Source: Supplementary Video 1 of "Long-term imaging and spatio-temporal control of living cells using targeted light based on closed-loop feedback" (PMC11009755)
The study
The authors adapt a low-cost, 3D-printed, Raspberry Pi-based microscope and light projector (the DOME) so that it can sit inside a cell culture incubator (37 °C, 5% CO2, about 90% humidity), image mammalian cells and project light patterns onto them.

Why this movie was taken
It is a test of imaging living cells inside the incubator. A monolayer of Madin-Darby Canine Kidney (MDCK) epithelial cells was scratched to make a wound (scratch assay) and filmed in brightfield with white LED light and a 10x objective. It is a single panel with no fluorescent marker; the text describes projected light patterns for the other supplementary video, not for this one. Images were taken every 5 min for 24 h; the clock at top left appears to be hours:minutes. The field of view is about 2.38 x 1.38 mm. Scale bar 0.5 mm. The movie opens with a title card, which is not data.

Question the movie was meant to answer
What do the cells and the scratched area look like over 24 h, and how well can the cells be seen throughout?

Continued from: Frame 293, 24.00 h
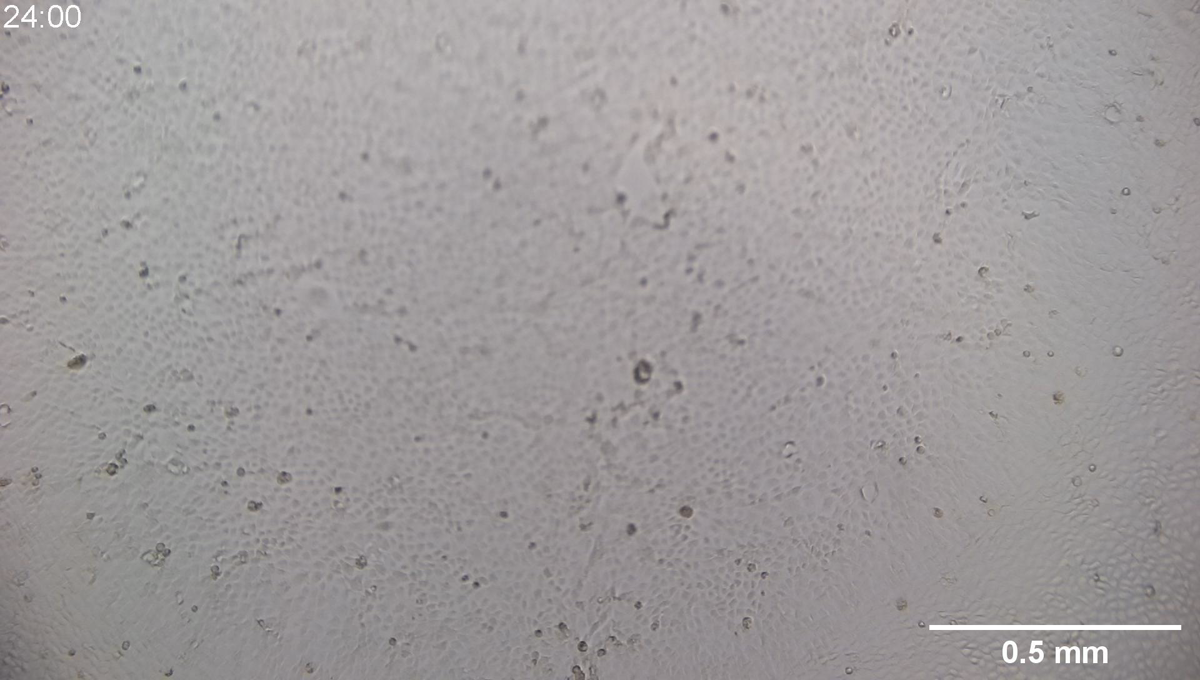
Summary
MDCK cells form a sheet in which E-cadherin junctions linked to actomyosin couple neighbours. A free edge allows cells to crawl inward and followers to move with them. At 00:00 two sheets faced a bare strip 0.85-0.9 mm wide. Both margins crept inward at 10-20 µm per hour within the first hour, and by 02:45 they were shallowly lobed, with followers a few hundred micrometres back moving too. Between about 04:05 and 07:10 the fastest stretches reached 30-40 µm per hour, and cells more than 0.4 mm behind both edges were flowing inward. The left margin smoothed while the right lobe led. Two clumps of cells left in the scratch spread on the bare surface, and the right sheet absorbed them at about 08:00-09:00 and 14:00-15:30.

The fronts met at about 16:30, and most of the lower slit sealed by about 18:10. The upper pocket then shrank from its sides, its lower tip filling later. At 24:00 a hole about 0.07 mm wide remained, so the wound nearly closed. The two fronts together covered about 40-45 µm per hour on average until contact; the widest, last-closing stretch averaged about 33. Crawling and spreading probably did most of this. Divisions are visible in both sheets, but their share is unmeasured; junctions, lamellipodia and actomyosin cables were not resolved.

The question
The movie answers the question clearly for the scratched area and well for many cells. Two cohesive cobblestone sheets cross the wound as uneven fronts (02:45, 12:25), leave an upper pocket as the main opening (19:45) and almost close it by 24:00. The bare area remains easy to distinguish throughout, and cell outlines extend across the seam at the end, which argues for a sheet able to migrate for a day.

Individual outlines are visible over much of the field but faint, and blurred in parts, notably the upper centre at 24:00. At one image per 5 min, single cells can be seen to round up and split into two daughters (for example 01:30, 07:10, 12:25, 16:25, 21:45), and others to contract into dark balls that never divide (00:40, 17:45, 20:40). Lamellipodia cannot be read, and a full lineage or death count would need a marker. With no control, effects of imaging on cell health remain untested.

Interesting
First, dark, rounded bodies became roughly five times more numerous over 24 h. Some are loose, but more than a dozen arose in place as flat cells blebbed or contracted, so part of the increase is probably death and extrusion. Whether scratch damage, crowding or light causes it is unknown. A caspase or membrane-permeability dye, compared with unilluminated wells, would tell.

Second, the rears of the sheets kept approaching after contact but slowed steadily, from about 30 µm per hour at 09:20-15:30 to 15-20 just after closure began and about 3 in the last 2 h. Followers may repack stretched cells until crowding or new junctions stop them. The slowing is well supported, the cause is a guess. Nuclear tracking with traction-force imaging and E-cadherin-GFP would test it.

Third, a left projection was overtaken by its neighbouring hollow (07:10-12:25), and a 0.06 mm slit bridged in 35 minutes. Curvature-dependent tension may smooth edges, whereas thin lamellipodia may bridge narrow gaps. The geometry is well supported, the mechanisms are guesses. Labelled actin and myosin, with laser cuts or separate Rac and myosin inhibition, would test them.

